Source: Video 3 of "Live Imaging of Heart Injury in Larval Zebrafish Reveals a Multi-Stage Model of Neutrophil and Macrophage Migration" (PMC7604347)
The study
The authors use a laser to make a small, localized wound at the tip (apex) of the ventricle in anaesthetised zebrafish larvae 3 days after fertilization, then use live imaging to follow neutrophils and macrophages. A tail fin cut serves as a comparison injury.

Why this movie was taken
It is part of the basic description of immune cells at the injured heart. The larva carries Tg(mpx:mCherry), which labels neutrophils; they appear as bright cells on a dark, greyscale background. The heart muscle itself is not labelled. It is a single-panel epifluorescence recording described as real time, with the heart beating. Some frames carry an overlay: dashed outlines marked V (ventricle) and A (atrium), and an arrow marked "Site of laser injury". No clock or scale bar is visible in the frames supplied, and the time after injury is not stated. Many frames are repeats.

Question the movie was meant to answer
Where are neutrophils around the injured, beating heart, and how, if at all, do they move over short times?

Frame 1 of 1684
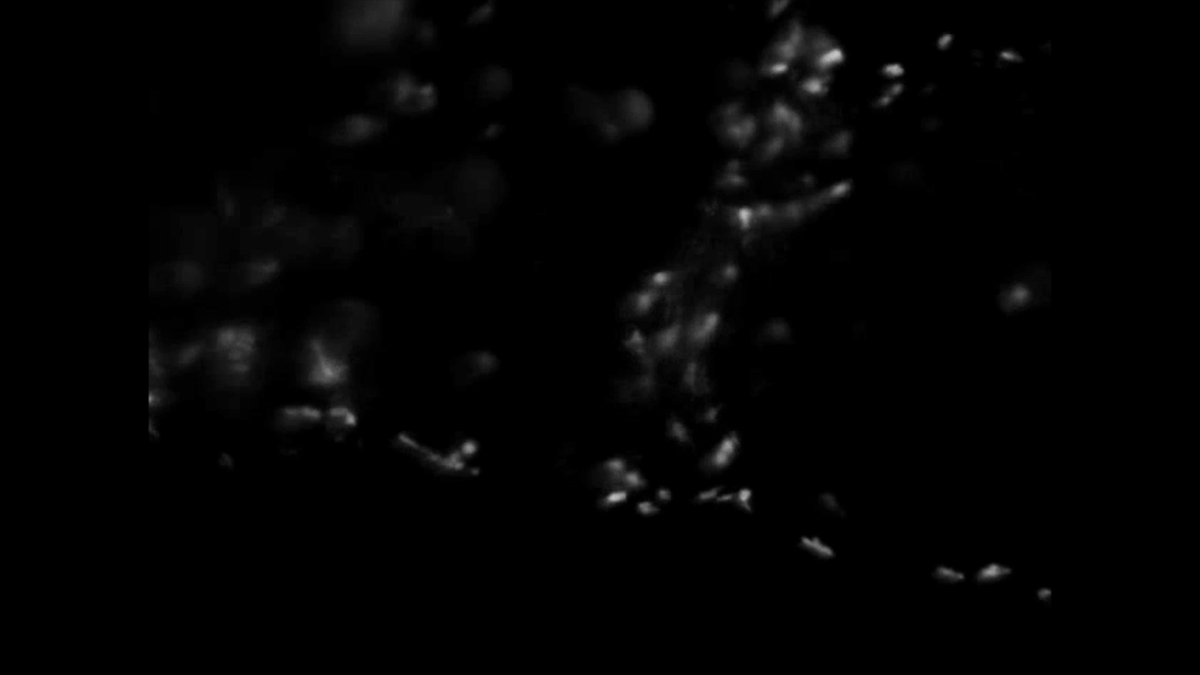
The system is a two-chambered larval zebrafish heart, wounded by laser at the ventricular apex, together with the neutrophils that may respond to it. Blood passes from atrium to ventricle and out to the body, while neutrophils patrol the surrounding tissue. In other zebrafish wounds, damaged cells release signals such as hydrogen peroxide and chemokines, and neutrophils crawl toward them, usually arriving before most macrophages. Crawling covers only about ten micrometres a minute, so in a real-time recording any fast displacement is more likely to come from the heartbeat or blood flow; the movie can test whether neutrophils ride the heart wall or move over it.

At this moment, mpx:mCherry neutrophils are scattered widely, with many gathered in a loose band of rounded and short elongated cells running through the cardiac region, probably on or beside the heart. Other neutrophils, several stretched or branched as crawling cells often are, lie in a line that probably follows the larva's ventral surface. Deeper cells are out of focus, so their depth and true shape are uncertain. Because the myocardium is unlabelled and nothing yet marks the chambers or wound, this frame alone cannot show which cells have been recruited, or whether any are moving.

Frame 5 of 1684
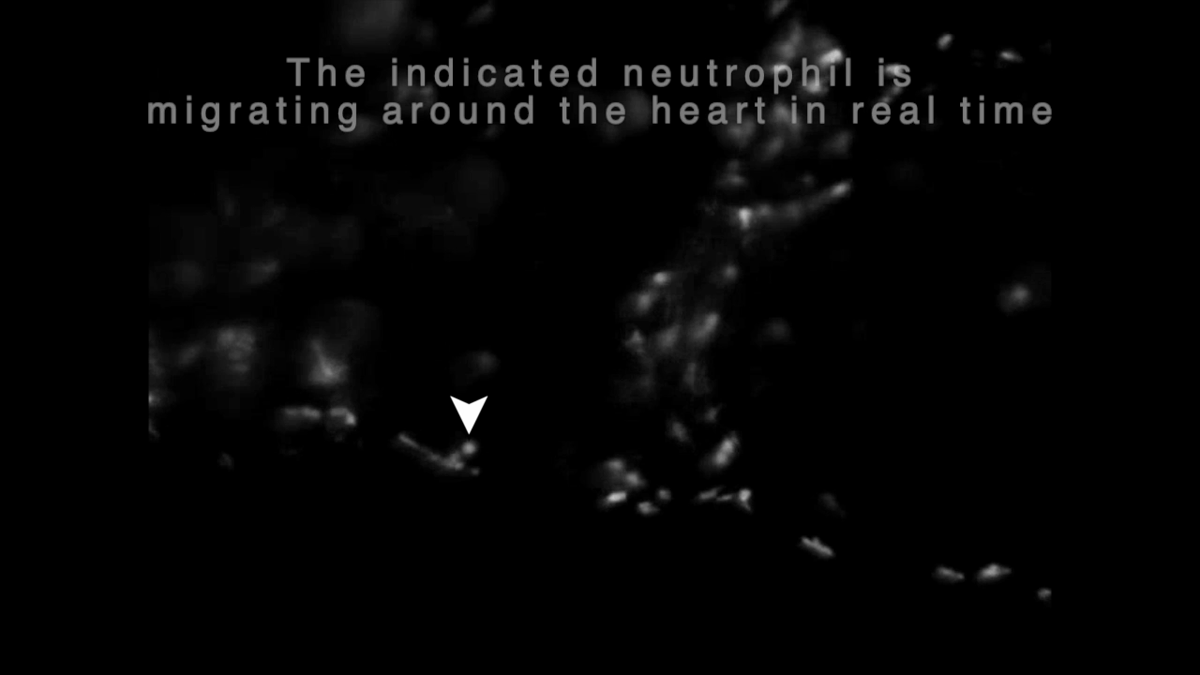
No neutrophil has changed position or shape, and even the cells in the cardiac band show no heartbeat displacement. A larval heart at this stage usually beats about two to three times a second, so this is probably a held image for the caption, and the stillness says nothing about whether the cells are moving or the heart is beating.

The authors' arrowhead singles out one small, rounded mpx:mCherry neutrophil beside a long, thin cell or chain of cells near the probable ventral surface, apart from the main band. The caption calls it "migrating around the heart", but that movement is not yet visible. If the cell is crawling, actin-driven protrusion at its front should change its shape and carry it only slowly; travel across the cardiac region within seconds would point instead to transport by the beating wall or moving fluid. Its position suggests that the heart may extend into the dark, unlabelled space between it and the band, though no chamber is outlined.

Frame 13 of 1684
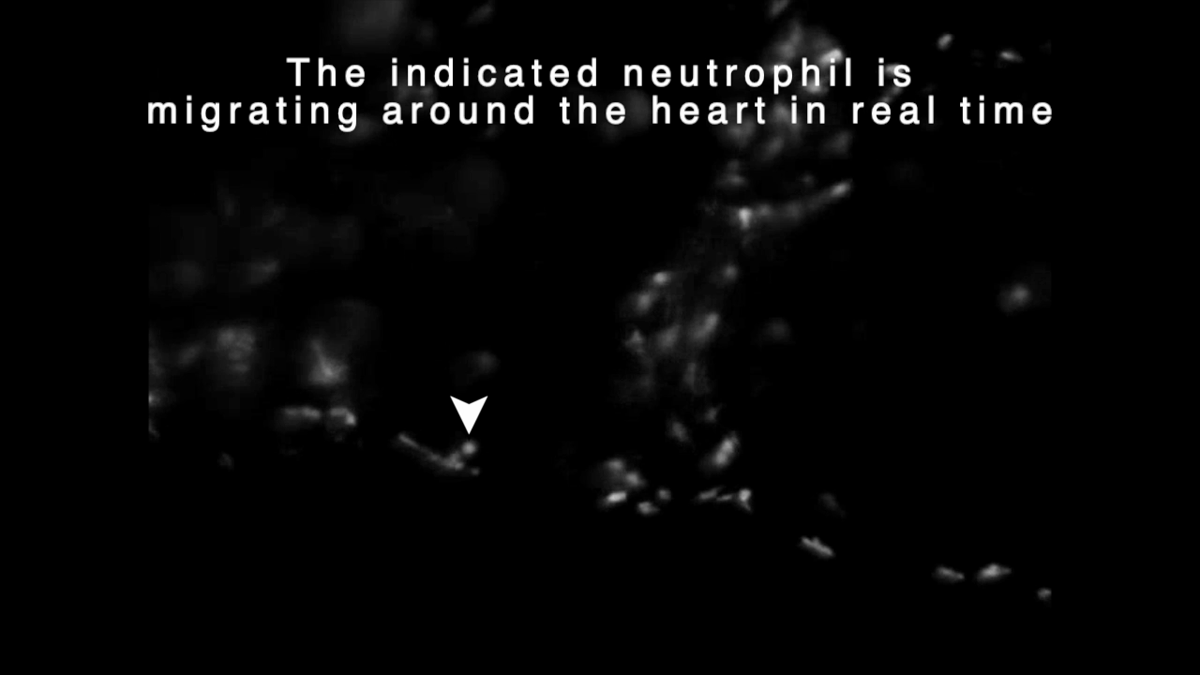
The neutrophils did nothing visible over this interval: the indicated cell stays round beside its elongated neighbour, and the cells of the cardiac band keep the same places and outlines while only the caption brightens. Crawling would be too slow to show over so few frames, but a beating ventricle would probably have jolted any cell attached to its wall, so the lack of even a small pulse fits a held image better than a stopped heart or neutrophils that have settled.

The interval therefore says nothing about whether the indicated neutrophil is migrating, or whether the band lies on the heart or in the tissue beside it. Once live frames begin, a neutrophil riding the myocardium should swing out and back with each beat, whereas one crawling over it should also shift its average position from beat to beat.

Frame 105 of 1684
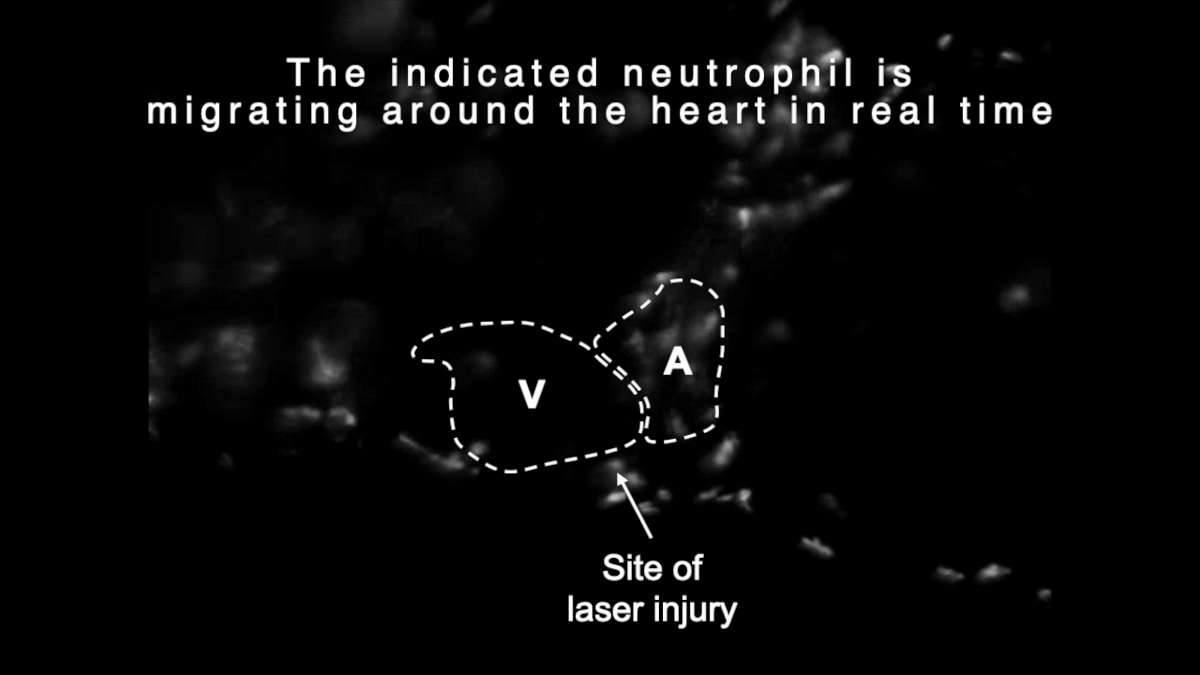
The heart begins to beat at the end of this interval, after a long held image, and it throws the indicated neutrophil about three cell widths along the ventricular margin toward the wound, then brings it back. The neutrophil at the atrium's dorsal edge becomes compact, then smears, on the same beat. Such a fast out-and-back swing is transport by the wall or fluid, not crawling.

The outlined chambers now show where the cells sit. The dark gap noted earlier is the ventricle, nearly free of mpx:mCherry cells apart from one dim, out-of-focus cell toward its narrow projection, probably the outflow tract. What I called the cardiac band overlaps the atrium but continues dorsally beyond it, so many of its cells may lie in neighbouring tissue or veins above or below the heart.

The marked wound lies at the ventricular margin near the atrium, with several neutrophils clustered just outside it. That fits recruitment by damage signals, but without an uninjured view these could be cells already resident in the pericardium or ventral body wall. The indicated neutrophil rests on the ventricular margin well away from the wound, toward the outflow end, so any travel along that margin can be judged as toward or away from the injury.

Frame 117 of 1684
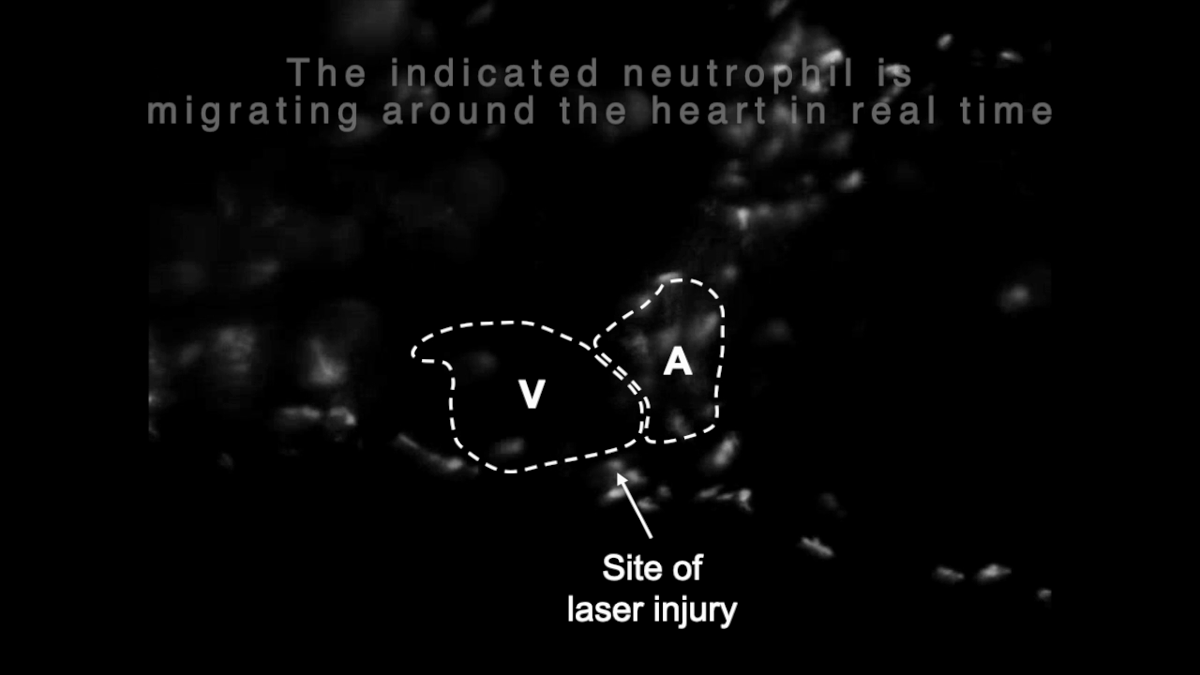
The beating heart displaces the indicated mpx:mCherry neutrophil again. It rests beside its elongated neighbour for most of the interval, then abruptly smears along the ventricular margin toward the wound, as it did on the previous beat. That is far too fast for crawling, so the contracting wall or displaced pericardial fluid probably carries it, and any net migration must be read from where it rests between swings.

A neutrophil at the dorsal edge of the atrium moves on the same rhythm: it shifts outward, then returns and smears along the margin, as expected of a cell riding a wall that fills and empties.

By contrast, the neutrophils clustered outside the wound and those along the ventral surface hold still. They are therefore probably in the pericardium or body wall rather than fixed to moving myocardium, although the ventricle may simply move less there.

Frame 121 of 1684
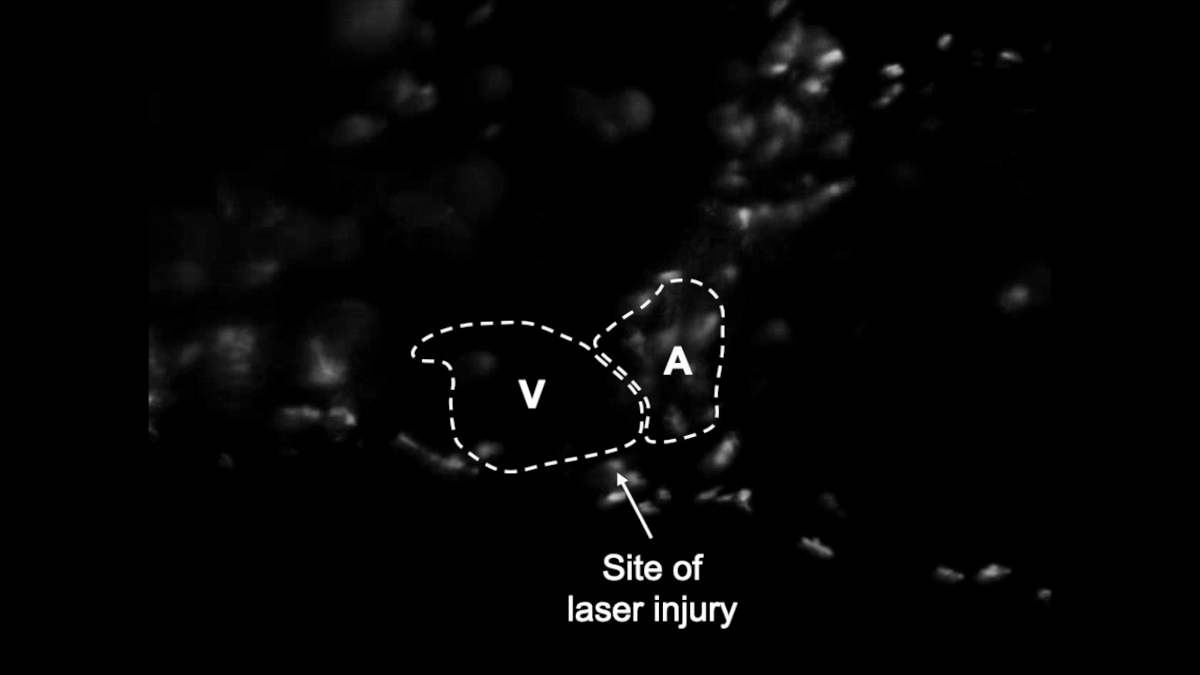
The indicated neutrophil is swinging back for the second time. The blurred streak along the ventricular margin shrinks toward a compact cell beside its elongated neighbour, close to where it began. Going out and back within a few frames on successive beats is what a cell pushed by the beating ventricle should do, either riding on its outer surface or in the thin pericardial space against it. Active crawling could not reverse several cell widths this fast, and a cell free in the bloodstream would be unlikely to return. Two cycles cannot show whether its resting position is also creeping toward the wound.

The elongated neighbour does not follow this swing, although the end nearest the ventricle brightens briefly with it, so the neighbour is probably anchored in the pericardium or body wall and only nudged by the beat. The neutrophils outside the wound also stay put, as does the dim cell over the ventricle, which is therefore probably not in its flowing blood. Neutrophils that seem to appear dorsally were hidden by the caption, and are not new arrivals.

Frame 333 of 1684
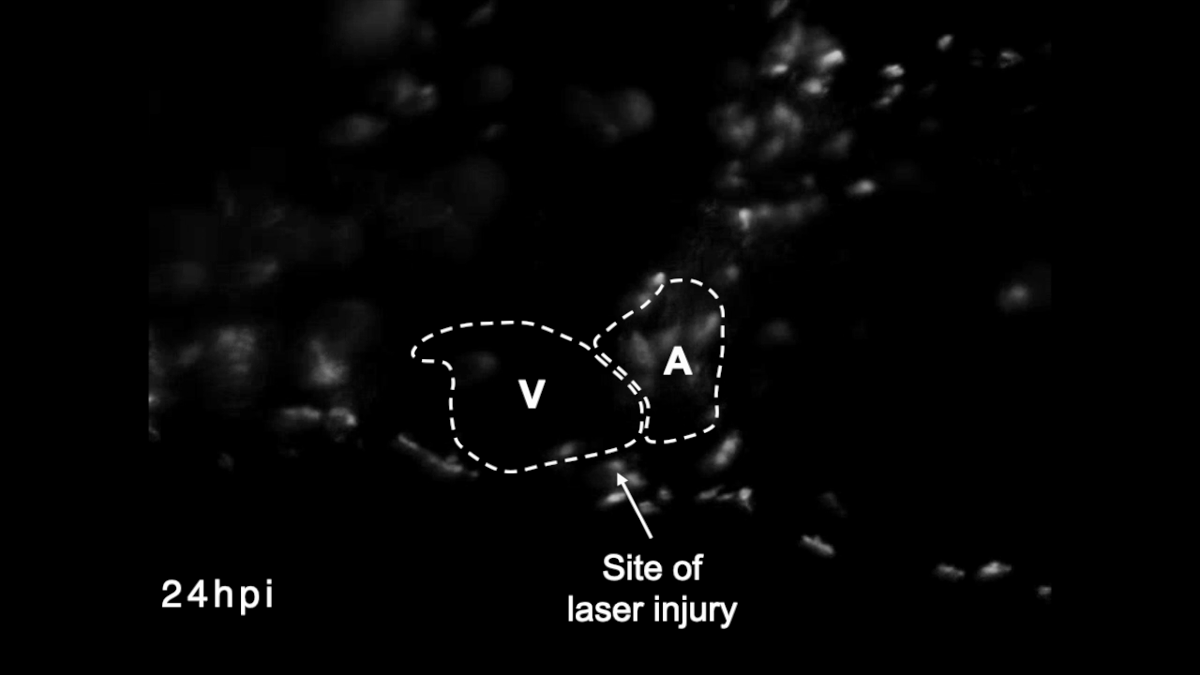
Two neutrophils are making steady net progress over the heart beneath the beat. The label gives 24 hours post injury, so this larva is probably about four days old; in laser-injured larval hearts neutrophil infiltration peaks near 6 hours and resolves by 48 (PMC8601713), so the stationary cells outside the wound could be late stayers or residents.

The indicated neutrophil leaves its anchored neighbour and creeps along the ventricular margin toward the wound. Each beat flings it three or four cell widths ahead and back, but its resting position advances about seven cell widths over some fourteen beats. A second mpx:mCherry cell, at first low over the atrium, moves along the atrioventricular border toward the dorsal side at a similar rate. Half a cell width per beat is far faster than crawling if playback is real time, so wall motion or pericardial fluid probably carries both.

Dorsal to the atrium, a neutrophil swings on and off the end of an elongated group with the beat, its resting place shifting outward until it stays apart. It too is probably moved by venous or tissue pulsation.

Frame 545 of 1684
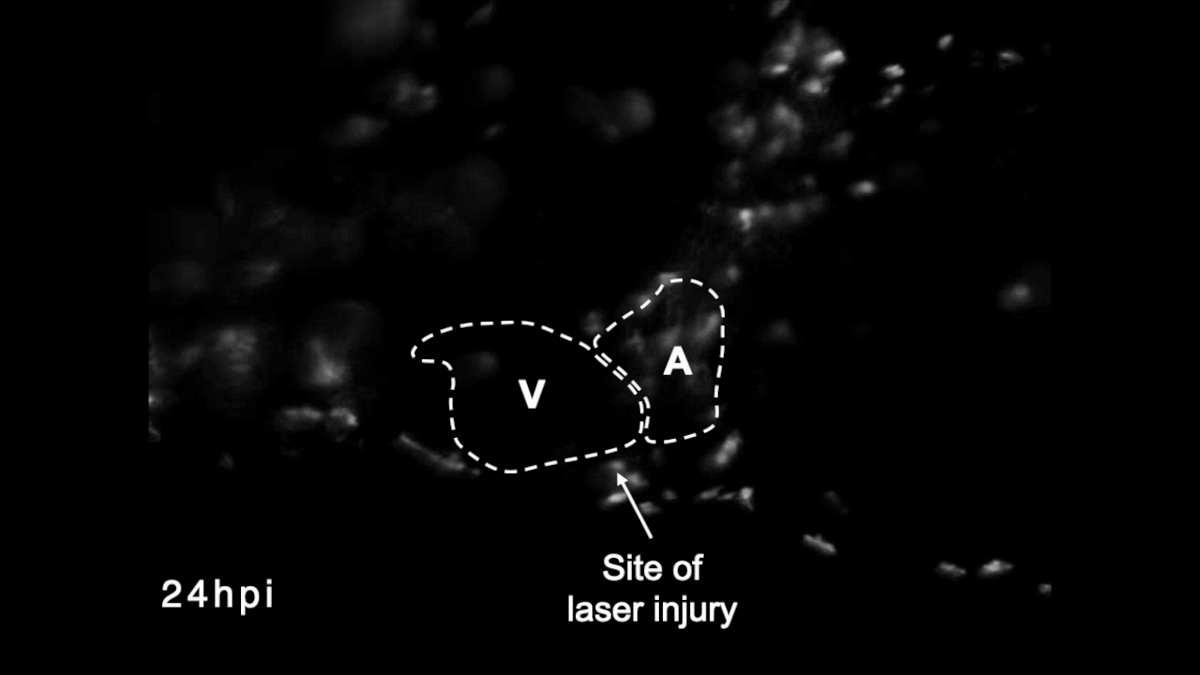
The indicated neutrophil reaches the wound and probably passes it rather than stopping. It nears the wound end of the ventricular margin, slips outside the outline and brightens among the wound-side cells, staying there for a few beats. It then fades, and a dim mpx:mCherry cell appears just beyond them, below the atrium. The short gap leaves the identity probable, but the positions form one continuous path. A lasting pause at the injury would suggest capture by wound signals; this visit lasts only some ten beats.

The second traveller continues along the atrioventricular border, brightens over the atrium as it comes into focus, and emerges as a faint round cell just outside the junction. It arrived by steady progress over many beats, not a single push.

The neutrophil at the atrium's dorsal edge alternates between compact and smeared without moving on, as expected of a cell attached to a wall that fills and empties. The other neutrophils by the wound hold position, with no lasting gain, so this interval shows no clear recruitment.

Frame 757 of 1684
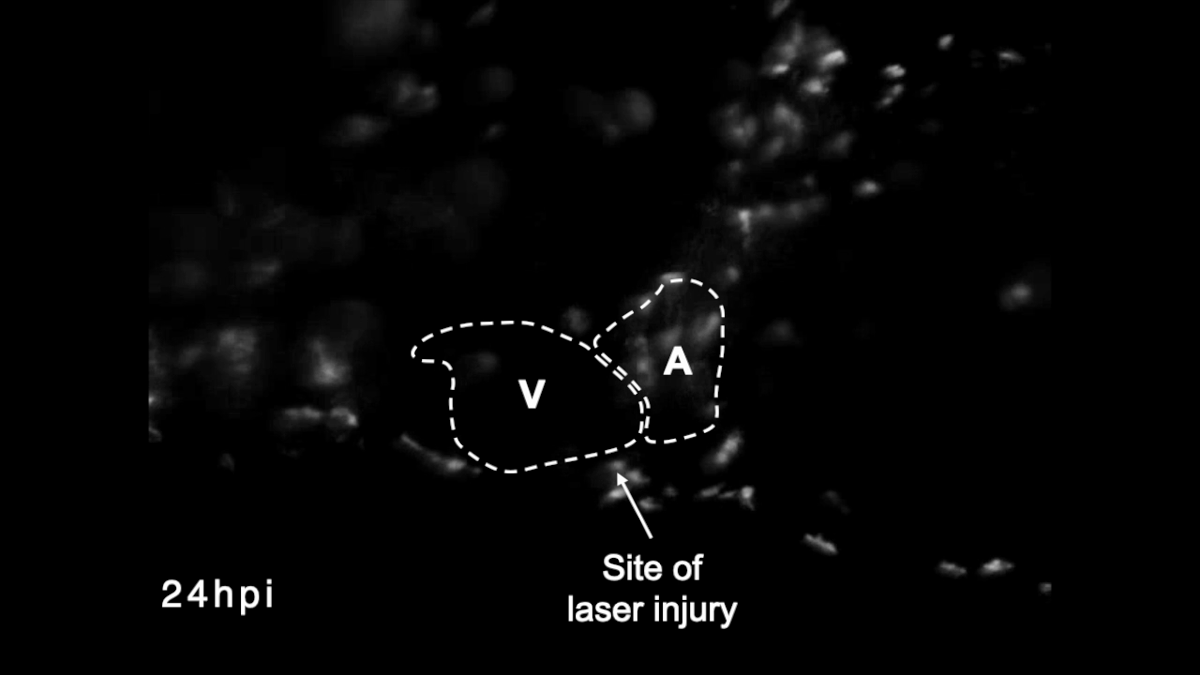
The neutrophil that passed the wound now travels up the atrioventricular border. It rises from below the atrium's wound-side corner and ends about halfway along the border, having advanced roughly seven cell widths in fourteen beats. That is the route the junction neutrophil took before it, so a shared path is already visible; a groove between chambers could guide fluid or loosely attached cells along it.

The earlier traveller has nearly stopped. The faint round cell just outside the atrioventricular junction stays in every view, rocks slightly with the beat and shifts only about two cell widths toward the ventricle. Since flow should keep moving a free cell, it is probably held by weak adhesion to the heart surface or pericardium.

The mpx:mCherry cell at the atrium's dorsal edge switches between compact and smeared without going anywhere new, so it is probably still held to the moving wall. The wound-side neutrophils hold position and gain no obvious newcomers, and the elongated ventral cell stays put.

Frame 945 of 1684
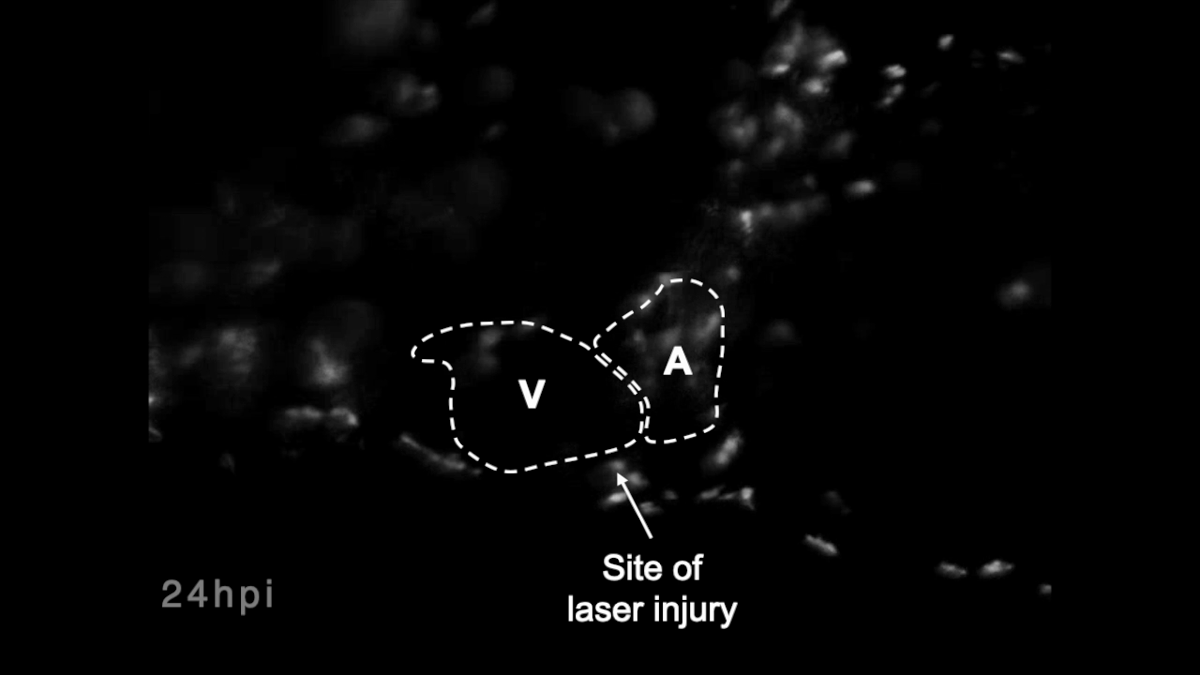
One neutrophil catches another beside the junction, and both then move over the dorsal ventricle toward the outflow end, away from the wound. The mpx:mCherry traveller on the atrioventricular border emerges beside the nearly stationary cell and closes on it. Each beat pushes the pair together and apart, so they look like one two-lobed cell or a single bright spot. Both then leave the junction; at the end one leads, near the long-standing dim cell, while the other lies behind on the margin. They overlap for several beats, so I cannot say which took the lead.

The slower cell sets off only once the newcomer reaches it. Contact could have freed or dragged it, a signal from the newcomer could have activated it, or it could merely have shifted into faster flow. Progress of a cell width or more per beat near the end is too fast for crawling in real time.

The atrial signal that shifts toward the junction and dims is the arriving traveller. The wound-side neutrophils stay put, with no clear newcomer, so movement around the heart need not lead to the injury.

